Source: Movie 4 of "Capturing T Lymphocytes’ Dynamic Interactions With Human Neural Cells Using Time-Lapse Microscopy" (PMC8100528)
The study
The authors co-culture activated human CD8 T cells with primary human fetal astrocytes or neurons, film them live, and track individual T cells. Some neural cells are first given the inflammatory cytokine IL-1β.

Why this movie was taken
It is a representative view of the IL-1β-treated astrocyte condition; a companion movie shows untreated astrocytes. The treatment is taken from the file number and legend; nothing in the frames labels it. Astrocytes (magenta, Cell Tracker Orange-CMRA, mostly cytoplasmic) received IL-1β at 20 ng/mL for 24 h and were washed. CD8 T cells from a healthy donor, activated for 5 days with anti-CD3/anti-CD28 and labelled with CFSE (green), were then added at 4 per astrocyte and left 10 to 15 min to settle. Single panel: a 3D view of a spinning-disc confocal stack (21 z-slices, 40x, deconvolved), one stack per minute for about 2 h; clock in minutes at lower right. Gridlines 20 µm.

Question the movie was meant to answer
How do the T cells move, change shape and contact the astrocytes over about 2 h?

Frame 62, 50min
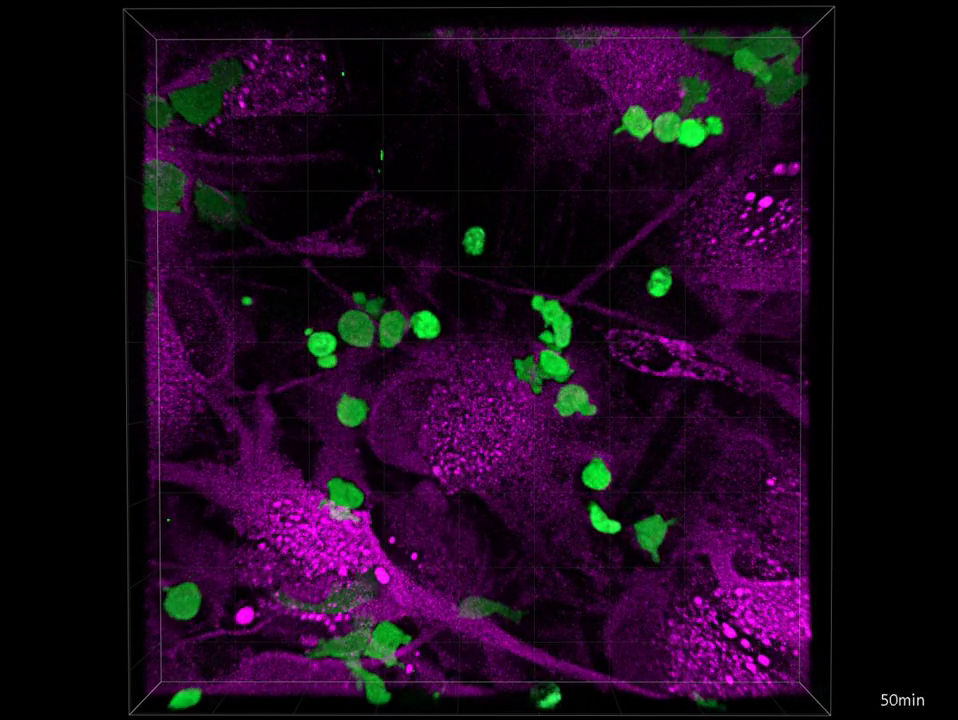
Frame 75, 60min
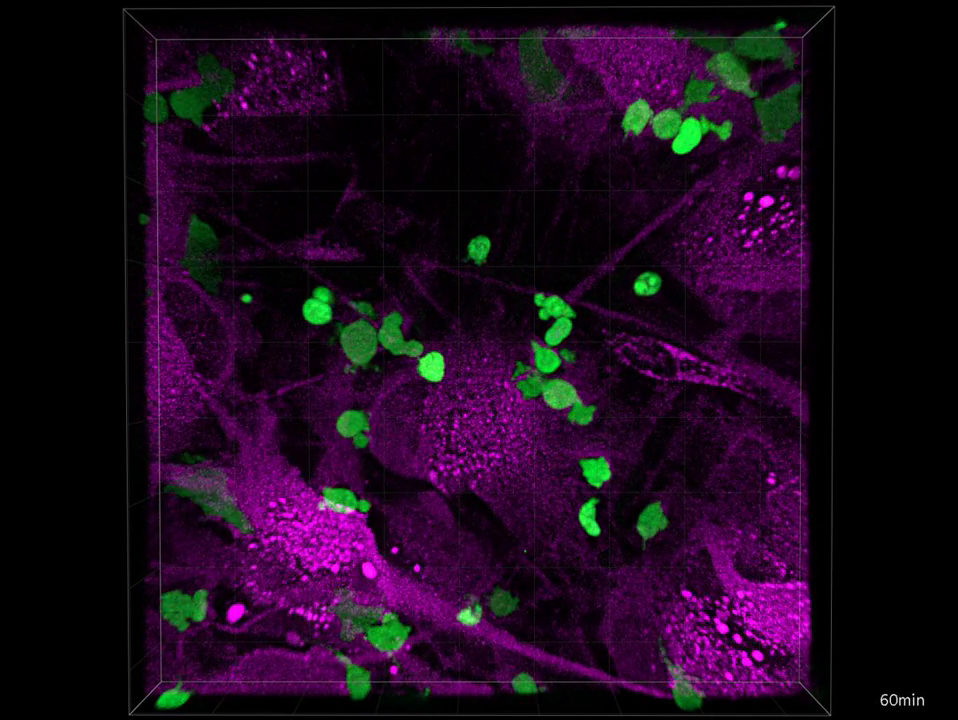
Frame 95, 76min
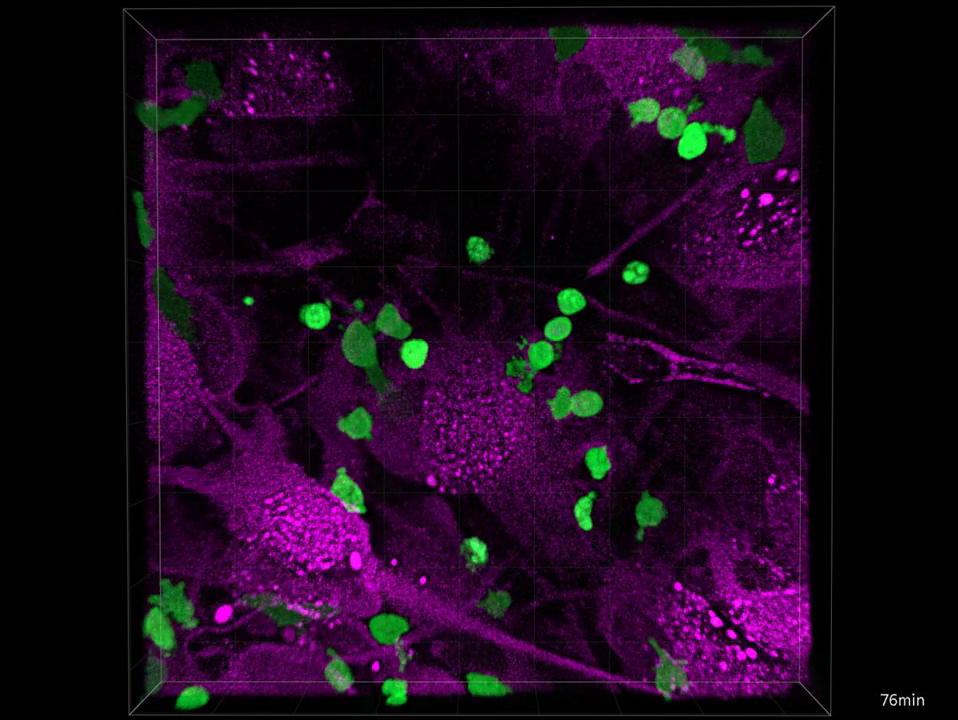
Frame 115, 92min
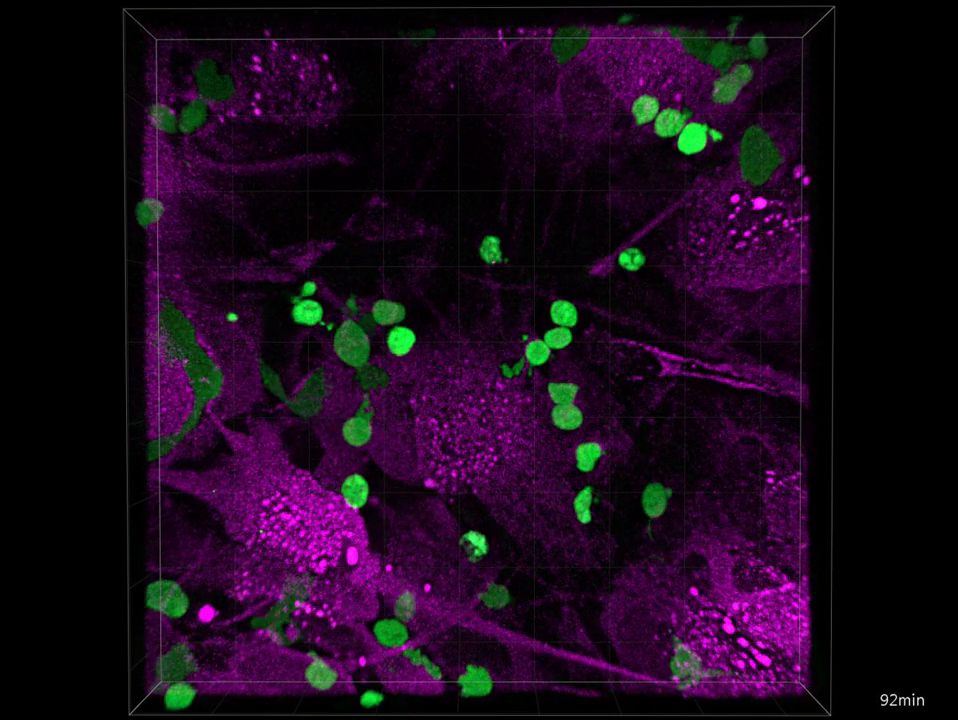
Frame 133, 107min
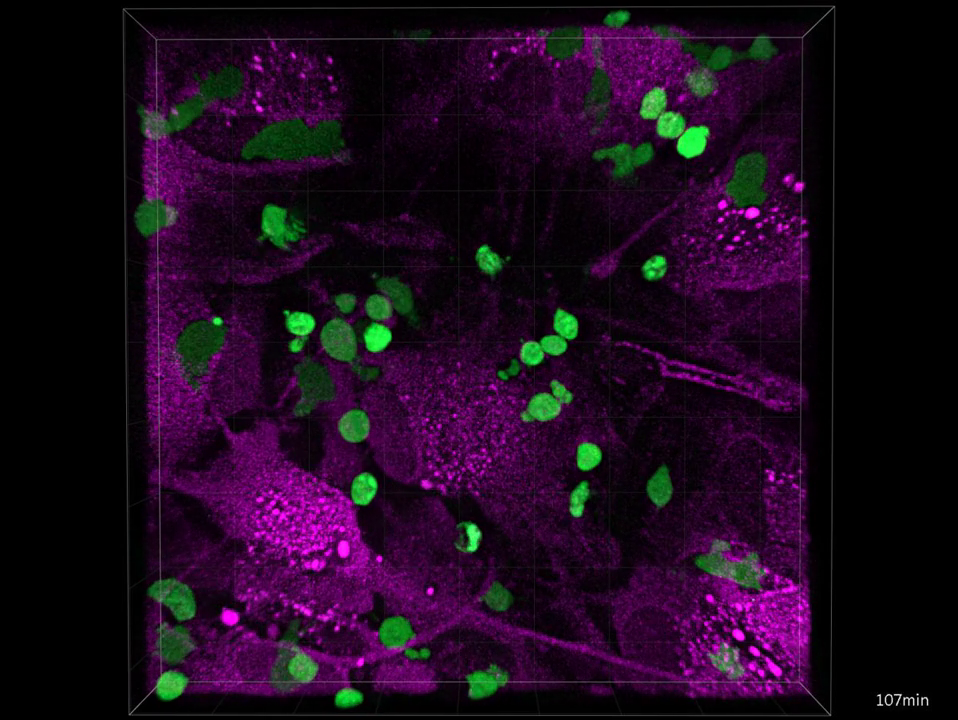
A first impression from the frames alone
Dim, flat T cells repeatedly enter or cross the same astrocyte soma, possibly passing beneath or into a fold of it. The frames show dim CFSE mixed with astrocyte granules in this soma at about 51-58 min, with a cell emerging on the opposite flank by 60 min. They show signal there again at about 93-97 min and a partial entry near 120 min. Earlier measurement found CMRA down about 10-25% where the dim cells lay at 51-58 min, but not under bright T cells on another soma at 5-10 min. Inference: the T cells squeeze under the soma or into an invagination and displace cytoplasm. Repeated use of one soma could mean a lifted or weakly attached base that offers a low-resistance route. Weak point: the later crossing barely lowered CMRA, and this rendered 3D view does not resolve depth.

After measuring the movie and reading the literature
T cells slip under astrocytes, pushing aside cytoplasm
Three dim, flattened T cells passed over or under one astrocyte's cell body and two of them left a brief gap in its dye, probably by squeezing beneath it, which the paper already reports and which also happens in the untreated culture.

The deciding test cannot be run: without raw xz slices or a membrane label, 'beneath' cannot be separated from 'in a side pocket', and depth was estimated for only one of three passages.

What is seen: three dim, flattened T cells enter or cross the footprint of the bright lower-left astrocyte, at about 50-61, 93-97 and 118-122 min. The first emerges on the opposite flank; the last is still on the flank when filming ends.

The rendering sets what the overlap can mean. Green is not reduced where astrocyte granules lie on the same line, and the overlap colour matches a separate maximum projection for each channel. A T cell therefore cannot hide astrocyte dye. In two of three passages dye did fall: to about 49-78% in the first and 47-79% in the third, against mostly 90-105% in cell-free frames. It returned after the first. The second passage removed none (96-102%). Nor is loss specific to dim cells: a bright cell over thin lamella gave 68-85%, and dim objects at lower right gave no loss.

Depth evidence is mixed. Matching frame 151 to the oblique view in Figure 1D places most of the third T cell level with the soma's granules and lower than nine bright or round cells, but its tail read higher and the body match was poor. Heights at the cut faces of the volume did not separate dim from bright cells overall; only two lower stretches of the left face put dim cells below the astrocyte edge.

This soma is not special. Three of six other soma boxes were overlapped in more frames, so a lifted, preferred base is unsupported; adhesion itself is untested. IL-1beta is not required: in the one untreated movie, dim T cells move through a granular astrocyte, reduce its dye to 24-75% and push granules aside.

The best reading is that these T cells squeeze beneath, or deeply indent, the astrocyte and briefly displace cytoplasm, likely in two passages and undecided in the other. The authors already say scanning T cells 'were able to migrate underneath astrocytes'. Flattened crawling under endothelium, with entry where adhesions are sparse, is published too. What remains new is a small measurement of reversible dye loss, not a phenomenon. Figures 1 and 3 were examined; the supplementary PDF was not opened.

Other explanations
1. T cell crawls on top of the soma. For: passage 2 loses no dye; green is dimmer over thick soma (about 70 against 115), as attenuation through the soma would give on an inverted microscope; bright cells also cause some dye loss. Against: strong loss in 2 of 3 passages, and passage-3 body no higher than the granules. About 18% for passages 1 and 3, 50% for passage 2.
2. T cell in a membrane pocket or truly inside the astrocyte. Allowed by dye void and displaced granules; no membrane marker or xz view to test it. About 10%.
3. Rendering occlusion or blending. Rejected by unreduced green on granules and the channel-wise maximum signature. About 2%.
4. This soma has a lifted base and is a preferred route. Adhesion untested; counts against it: 3 of the 6 other soma boxes were occupied in more frames, and one (top-right) also had 5 episodes. Not corrected for local T-cell traffic. About 5%, a separate question from 1-3.
5. IL-1beta is required. Against: the 1 untreated movie shows it too.

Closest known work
PMC8100528 (source, opened): states the same behaviour, T cells migrating underneath astrocytes; lacks dye-displacement and height measurements in the passages read. PMC5810271 (opened) is the nearest other paper: T cells crawl beneath endothelial cells, flattened, with larger area and slower, tightly confined against glass, entering where near-junction focal adhesions are sparse. Same: flat T cell under an adherent cell, and the adhesion idea already tested. Differs: endothelium, interference reflection. Left as new: only the reversible CMRA loss in 2 of 3 passages and a rough height for 1. PMC8899531 and PMC3271104 (not opened, abstracts only): T-cell/astrocyte contact during CNS entry.

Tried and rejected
Subtracting 13% of green from red, assuming summed channels: dropped after a check showed a channel-wise maximum. Edge-cut heights over all cells: did not separate dim from bright. A check failed on an import and a check returned nothing; both rerun. The 1 h panel was not triangulated because the frame match (75 or 76) was uncertain. One granule in a check read -0.02, a mismatch by eye. The first reader's contrast 'dye falls under dim but not bright cells' was not reproduced: some bright cells lose dye and some dim ones do not.

